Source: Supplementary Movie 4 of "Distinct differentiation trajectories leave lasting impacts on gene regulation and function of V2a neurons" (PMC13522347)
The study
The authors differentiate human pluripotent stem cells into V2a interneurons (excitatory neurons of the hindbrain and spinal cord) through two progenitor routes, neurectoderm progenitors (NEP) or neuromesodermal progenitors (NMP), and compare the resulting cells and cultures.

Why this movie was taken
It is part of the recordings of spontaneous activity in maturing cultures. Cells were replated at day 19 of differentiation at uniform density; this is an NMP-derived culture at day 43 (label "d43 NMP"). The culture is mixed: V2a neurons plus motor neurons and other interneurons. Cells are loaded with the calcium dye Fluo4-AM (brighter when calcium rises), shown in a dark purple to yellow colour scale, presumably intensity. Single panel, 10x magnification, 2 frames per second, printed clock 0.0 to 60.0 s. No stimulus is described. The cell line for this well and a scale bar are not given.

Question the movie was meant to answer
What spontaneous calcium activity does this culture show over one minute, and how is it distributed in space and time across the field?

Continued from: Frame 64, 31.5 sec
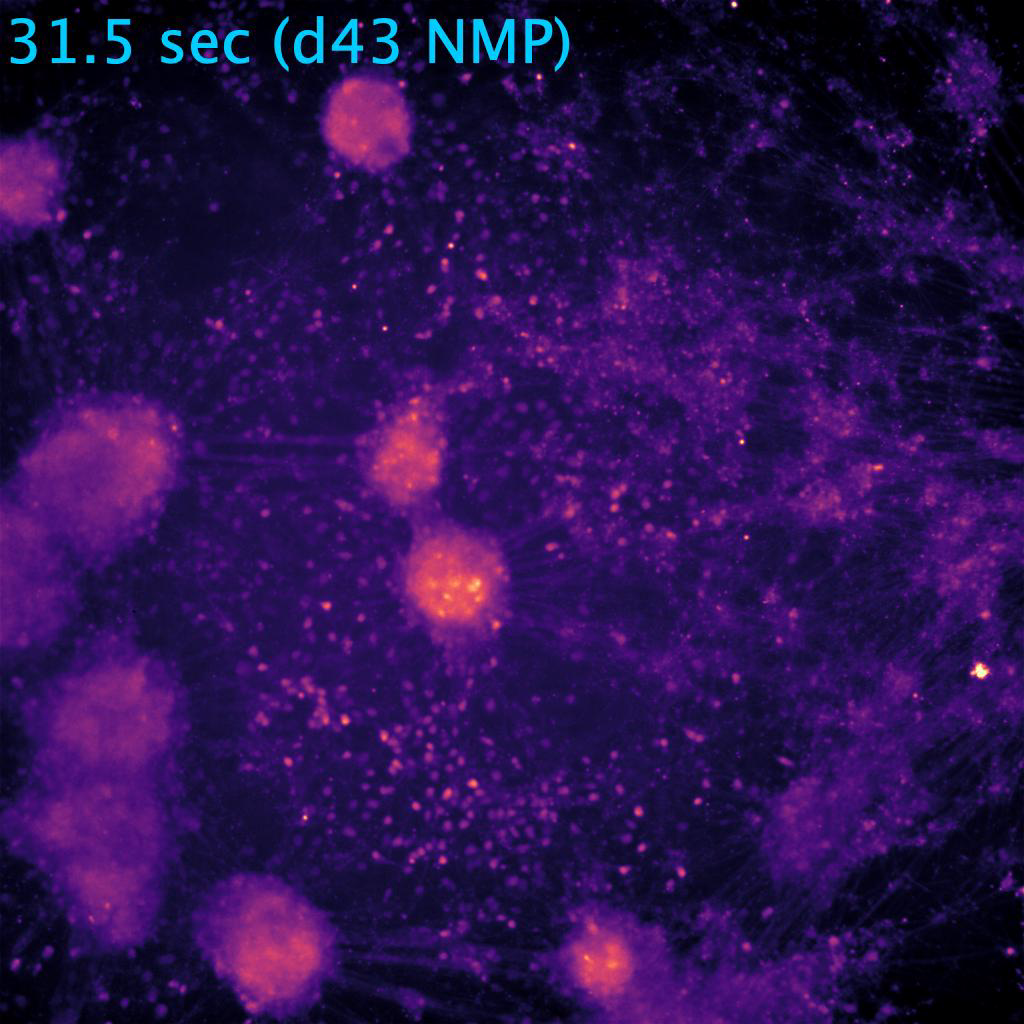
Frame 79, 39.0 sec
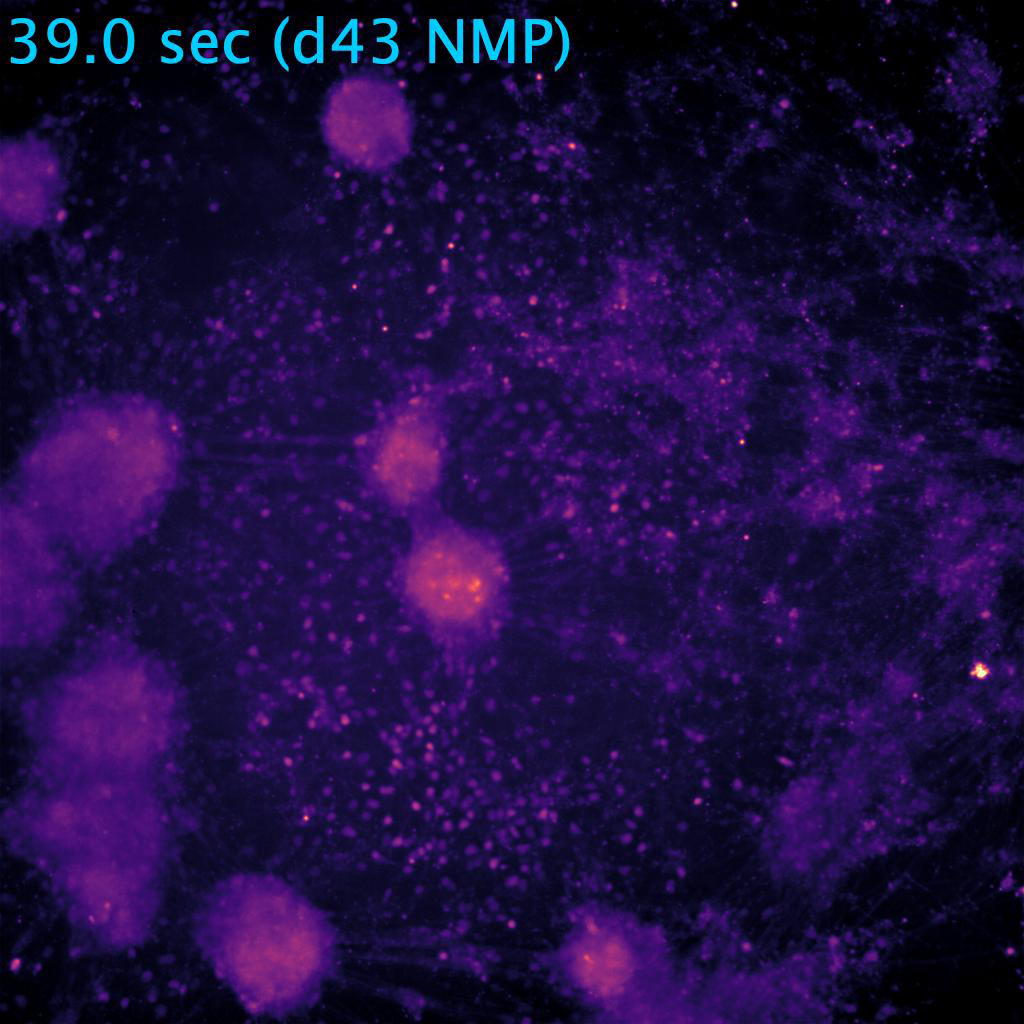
The network is recovering from its fourth burst, with no fifth by 39.0 s. Fluo4 falls steeply in all the clusters between 31.5 and 33.0 s, then only drifts down to a near plateau by about 35 to 36 s. This repeats the fast and slow clearance seen after the third burst. Roughly nine seconds of quiet since the 30.0 s peak fits a long recovery after strong bursts, when vesicles probably refill and potassium currents decay.

The lawn somata below the central pair follow two time courses. Most of the responsive ones peaked with the clusters and are near rest by about 33 s. A few delayed ones are brightest near 31.5 s, after the clusters have largely cleared, and fade over the next several seconds. A second, later rise cannot be slow clearance alone; these cells probably fire late, or release calcium from internal stores, and some could be glia.

Isolated activity persists: a soma at the left edge of the upper central cluster, near where the bundle from the left cluster arrives, is bright from about 37 to 39.0 s. Its neighbours stay near rest, so it is not recruiting the network at this point.

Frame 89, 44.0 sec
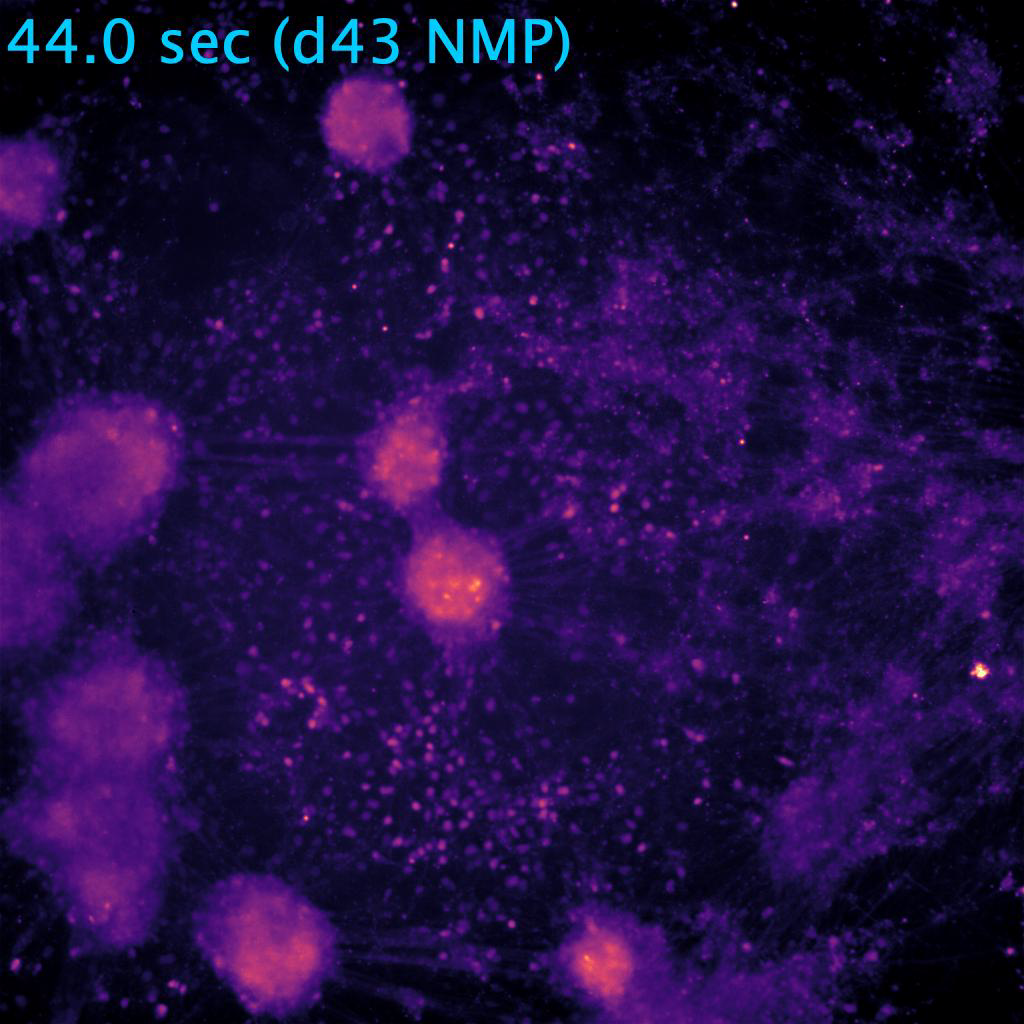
After about ten quiet seconds the network stirs with a weak, partial event. Between 40.0 and 42.0 s calcium rises a little in the top cluster and the right-hand bottom one, and faintly in the other bottom cluster, the upper central one, the left rim and the cluster at the upper left edge, while the lower central cluster scarcely changes. In the top cluster the rise is about as large as in the second event, but elsewhere it is smaller, so excitation seems to start in part of the network and fail to ignite the rest. It mostly subsides by 43.0 s, except in the bottom clusters.

By 44.0 s, fourteen seconds after the last peak, calcium is climbing again in the central pair, the top cluster, the inner edge of the left cluster and the two bottom ones, while the lower-left clusters barely change. This could be the foot of a fifth burst or another weak event. The longer wait means the eleven-second pauses were not a fixed rhythm; recovery probably permits a burst, while chance firing helps set when it starts.

A compact group of lawn neurons left of and below the central pair brightens together by 44.0 s, suggesting shared input or local coupling.

Many single cells light around the weak event: one soma just below the lower central cluster brightens from about 39.5 s and peaks near 42.5 s, and another at the left cluster's upper inner edge is bright from about 41.5 to 43.0 s. They may share its input or add to the slow build-up.

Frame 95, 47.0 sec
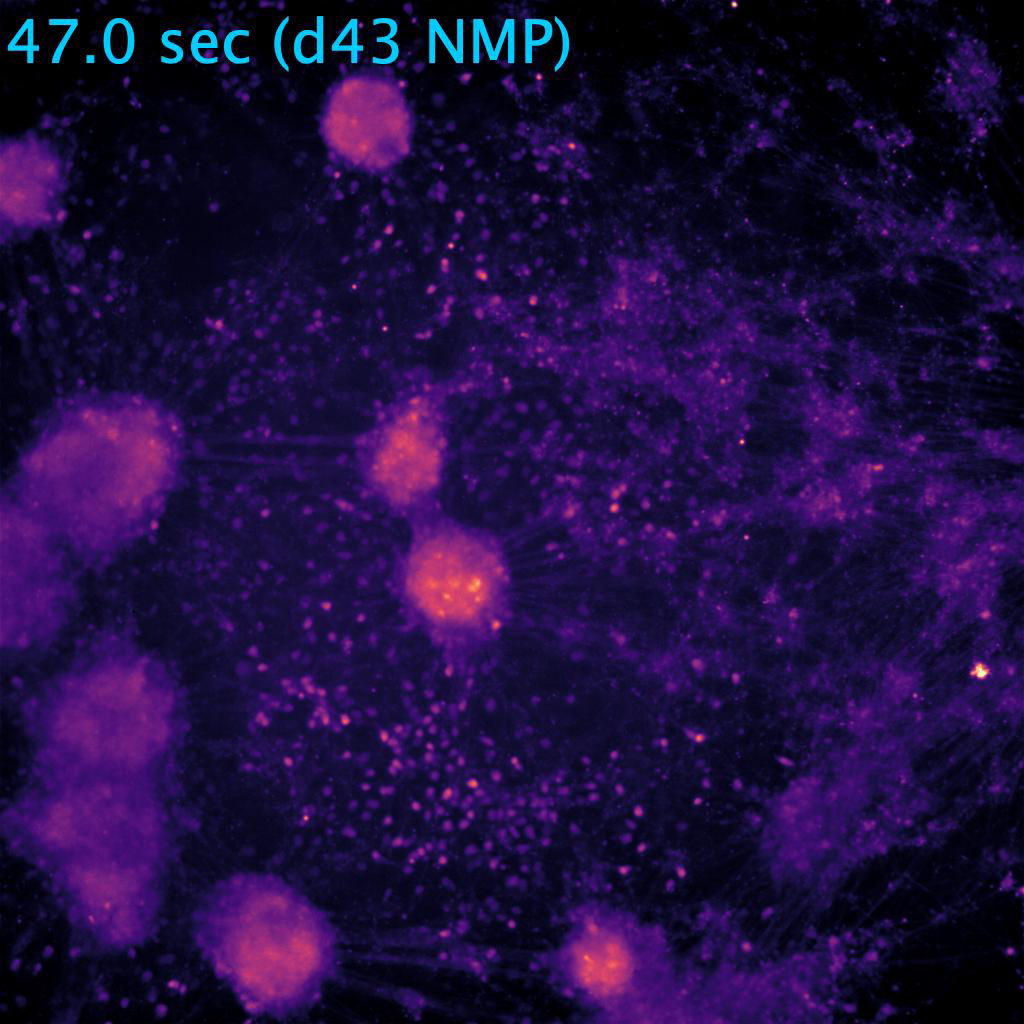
The rise at 44.0 s was the foot of a full fifth burst, which follows the weak event near 41 s by about four seconds, much as the third burst followed the weak second event. Recruitment is stepwise: at 44.5 s the central pair, the top cluster and the left cluster's inner edge climb a little while lawn somata right of the central pair light, along with the process running toward them. By 45.0 s every distinct cluster is rising, and by 45.5 s they peak, with the lower-left ones well recruited. The same right-hand lawn cells also lit early in the third and fourth bursts, so this region may be a recurring ignition site, or simply one that receives strong early input.

The left cluster again brightens most along its inner edge. Bundles joining it to the central pair brighten, and a fainter strand toward the top cluster becomes visible, suggesting another axonal link.

Calcium is already falling by 46.0 s, and by 47.0 s most clusters are near their 44.0 s levels. A few lawn somata below the central pair are rising as the clusters fall, and another above it lights by 46.5 s, repeating the late responses seen after earlier strong bursts.

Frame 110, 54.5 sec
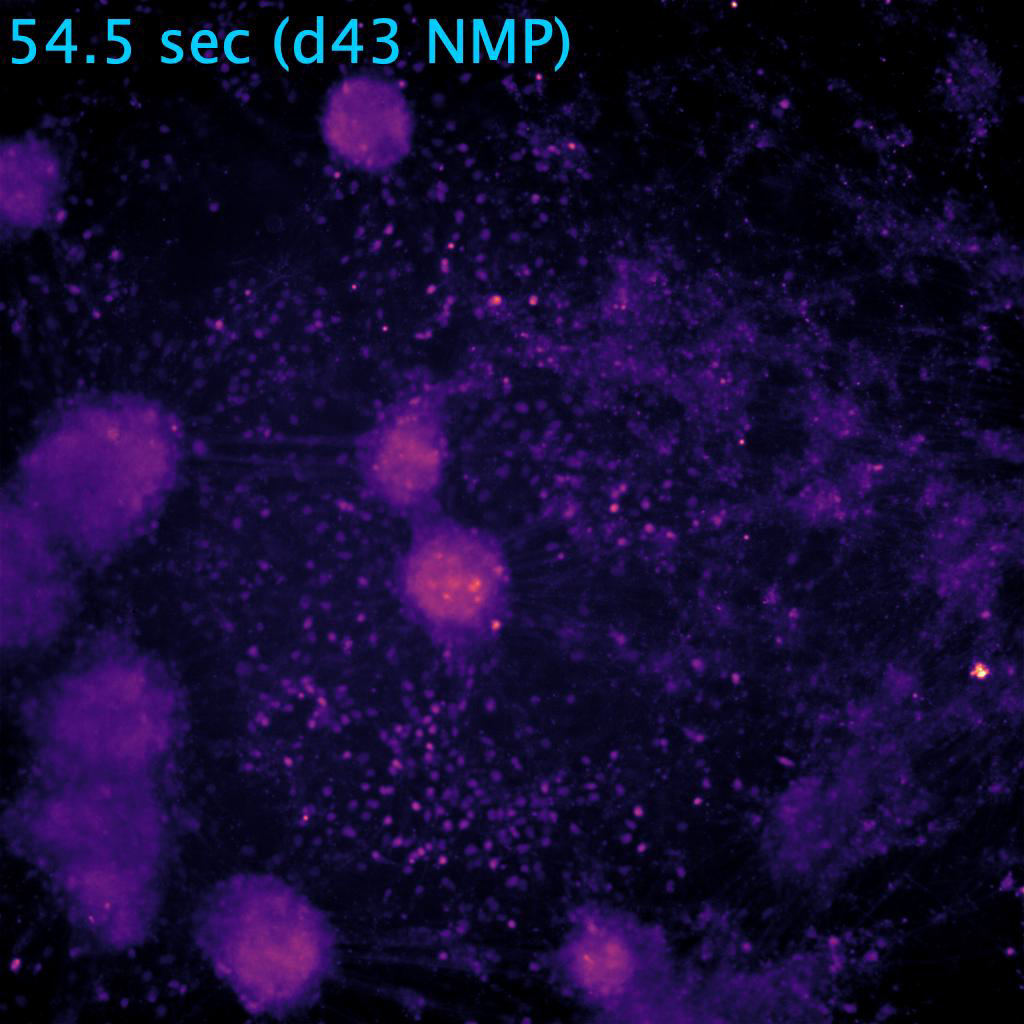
The network is quiet after its fifth burst, with no sixth about nine seconds after the 45.5 s peak. Calcium drops quickly in every cluster to 48.0 s, then drifts to a near plateau by about 51 s, repeating the two-phase clearance seen before. Most lawn somata below the central pair dim too, the delayed ones last.

Two kinds of single-cell activity persist in the lawn above the central pair. One soma bright from about 46.5 to 50 s is a follower: it has lit about a second after the peak of each of the four strong bursts so far and not after the weak events, so it probably needs strong network drive. A close neighbour that lights from 51.5 s and dims by 54.5 s behaves differently; it was also active near 25 to 27 s and 37 s, with the network quiet, so it probably fires by itself.

From about 53.5 s the soma at the lower right edge of the lower central cluster is bright again. It has lit alone near 9 to 11 and 24.5 to 27 s, and with the strong bursts too, so it probably fires intrinsically without reliably igniting the network. In rodent spinal cultures, blocking AMPA receptors stops network bursts but leaves asynchronous intrinsic activity at about 30% of electrodes (PMC7198714). Inhibitory interneurons, if present, could also help hold such sparks in check.

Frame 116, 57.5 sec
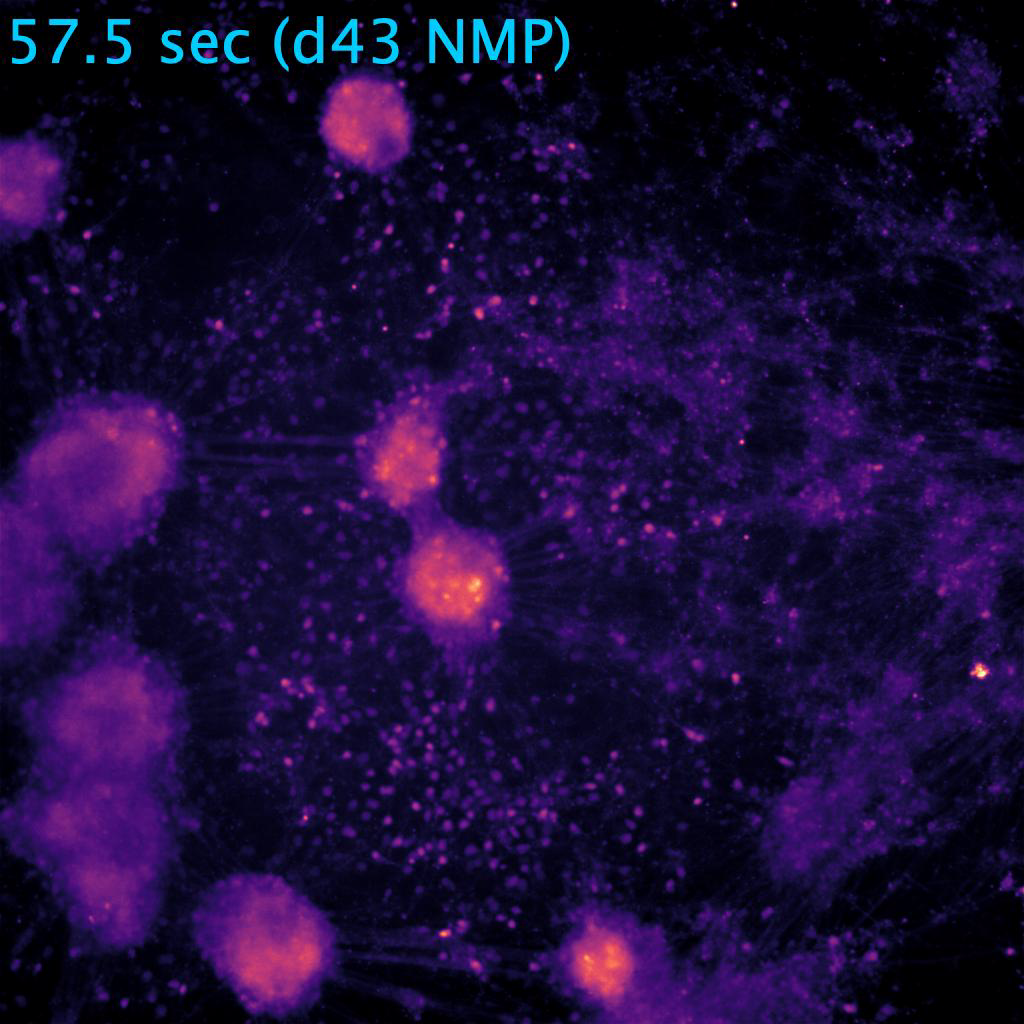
The network is entering a sixth burst, again as a slow ramp. Among the first to rise are lawn somata right of the central pair, two of which brighten modestly by 55.0 to 55.5 s. Calcium then edges up in the upper central and right-hand bottom clusters from 56.0 s, and climbs faster through 57.5 s in the central pair, the top cluster and the two bottom ones. The left cluster lights mainly along its inner edge, and the lower-left ones rise only modestly, as in the build-up to the fourth burst. Signal is still rising about twelve seconds after the last peak, so recovery has again taken roughly ten to fourteen seconds. Bundles between the left and central clusters, and between the bottom clusters, brighten, consistent with axons sharing the excitation.

The compact lawn group left of and below the central pair brightens a little by about 57.0 s, as it did at 44.0 s, probably through shared early input.

The soma beside the lower central cluster has been bright since about 53.5 s and is fading at 57.5 s. It was also bright before the fourth burst's ramp, but its firing near 9 to 11 s led to no strong burst for several seconds, so it may contribute, though chance remains plausible.

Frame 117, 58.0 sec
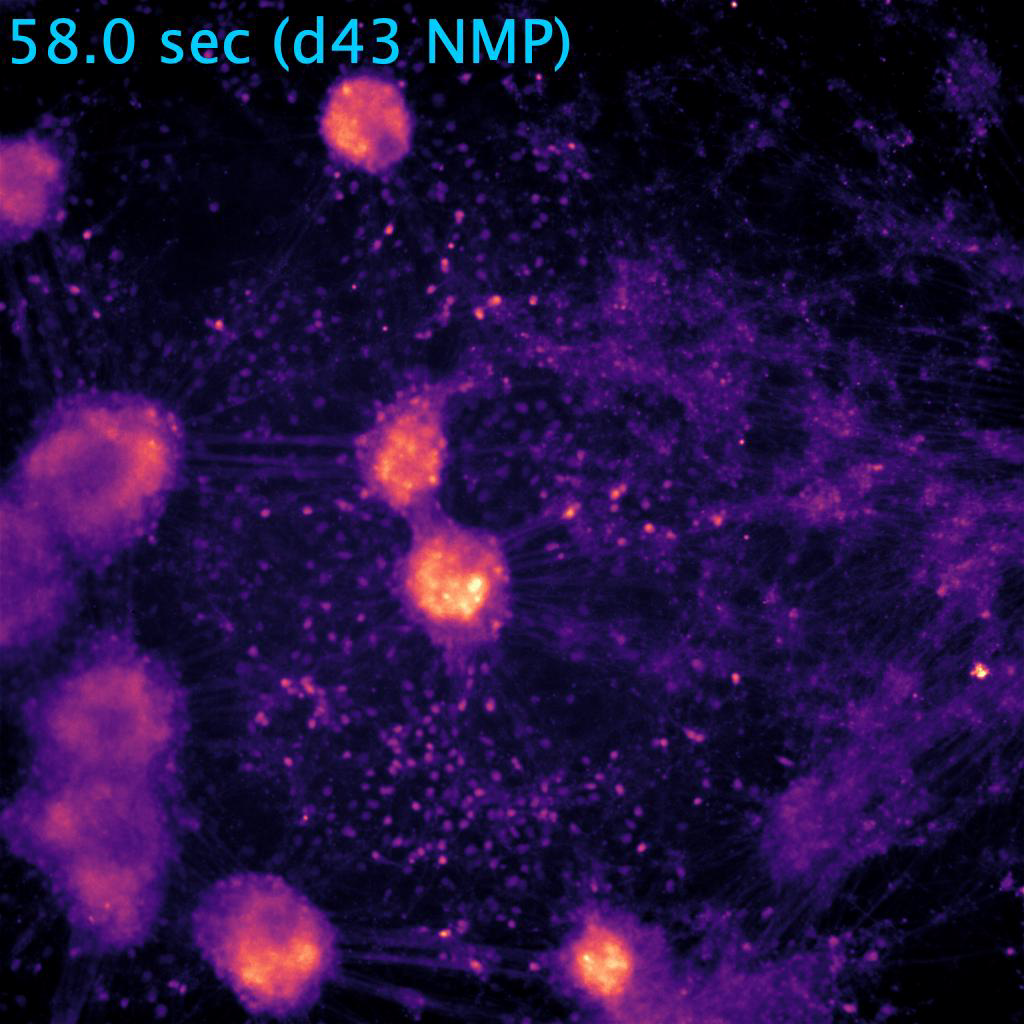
The slow ramp now tips into the steep phase of a sixth network burst: within half a second calcium jumps in every distinct cluster, most strongly in the lower central, top and two bottom ones. The left cluster again lights as a rim around a dimmer core, and the lower-left clusters join more modestly. As in the fourth burst, this suggests recurrent excitation has passed the point where active cells drive the rest together. Whether this is the peak cannot yet be told.

Axon bundles between the left and central clusters brighten, as do strands from the left cluster toward the top one and toward the cluster at the upper left edge, so spikes probably travel along several routes.

The lawn somata right of the central pair surge in this same step, with the process linking them to the lower central cluster. Some of them were modestly active just before the clusters began to ramp, yet they stayed at that level for two to three seconds and reached full brightness only with the rest. They are therefore early members and possible amplifiers, but their first activity did not ignite the burst at once. Most other lawn neurons barely change.

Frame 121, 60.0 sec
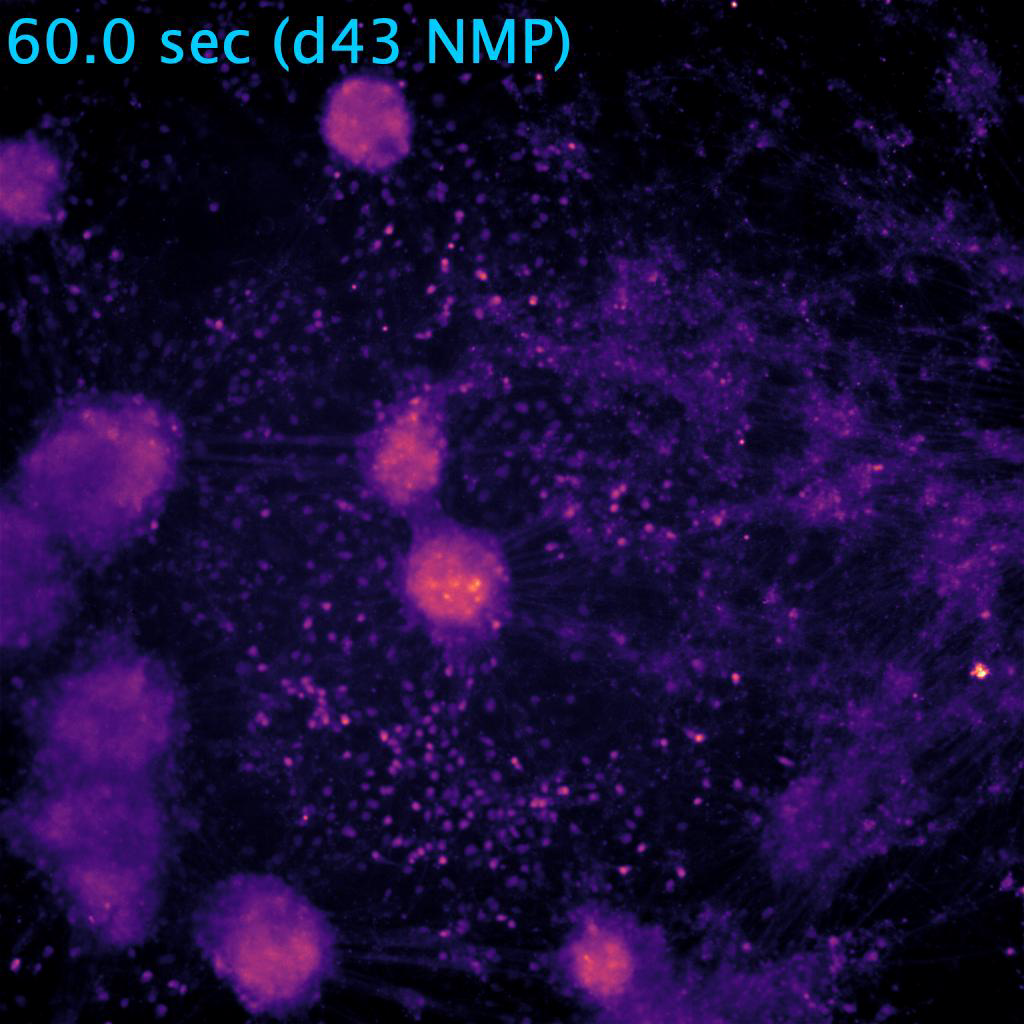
The sixth burst peaks around 58.5 s, when the central pair, the top cluster and the two bottom ones are all at their brightest. Firing then collapses: calcium drops steeply in every cluster from 59.0 to 60.0 s, and the axon bundles dim with them. The clusters are still above rest when the recording ends, so the slow clearance phase is cut off.

The lawn somata right of the central pair fade too. A few below it brighten as the clusters fall, and the late responder above it lights again by 59.5 to 60.0 s, so the delayed group has now followed all five strong bursts. These cells probably fire late or release calcium slowly.

Over the minute, the strong bursts peak about 13 to 15.5 s apart. The weak second event, and the fainter one near 41 s, look more like failed starts of the bursts that followed within a few seconds than beats of their own. This loose rhythm fits recurrent excitation igniting a recovering network, with chance firing shifting the timing. Without blocking glutamate receptors, or identifying V2a cells, the mechanism and their share remain inferred.

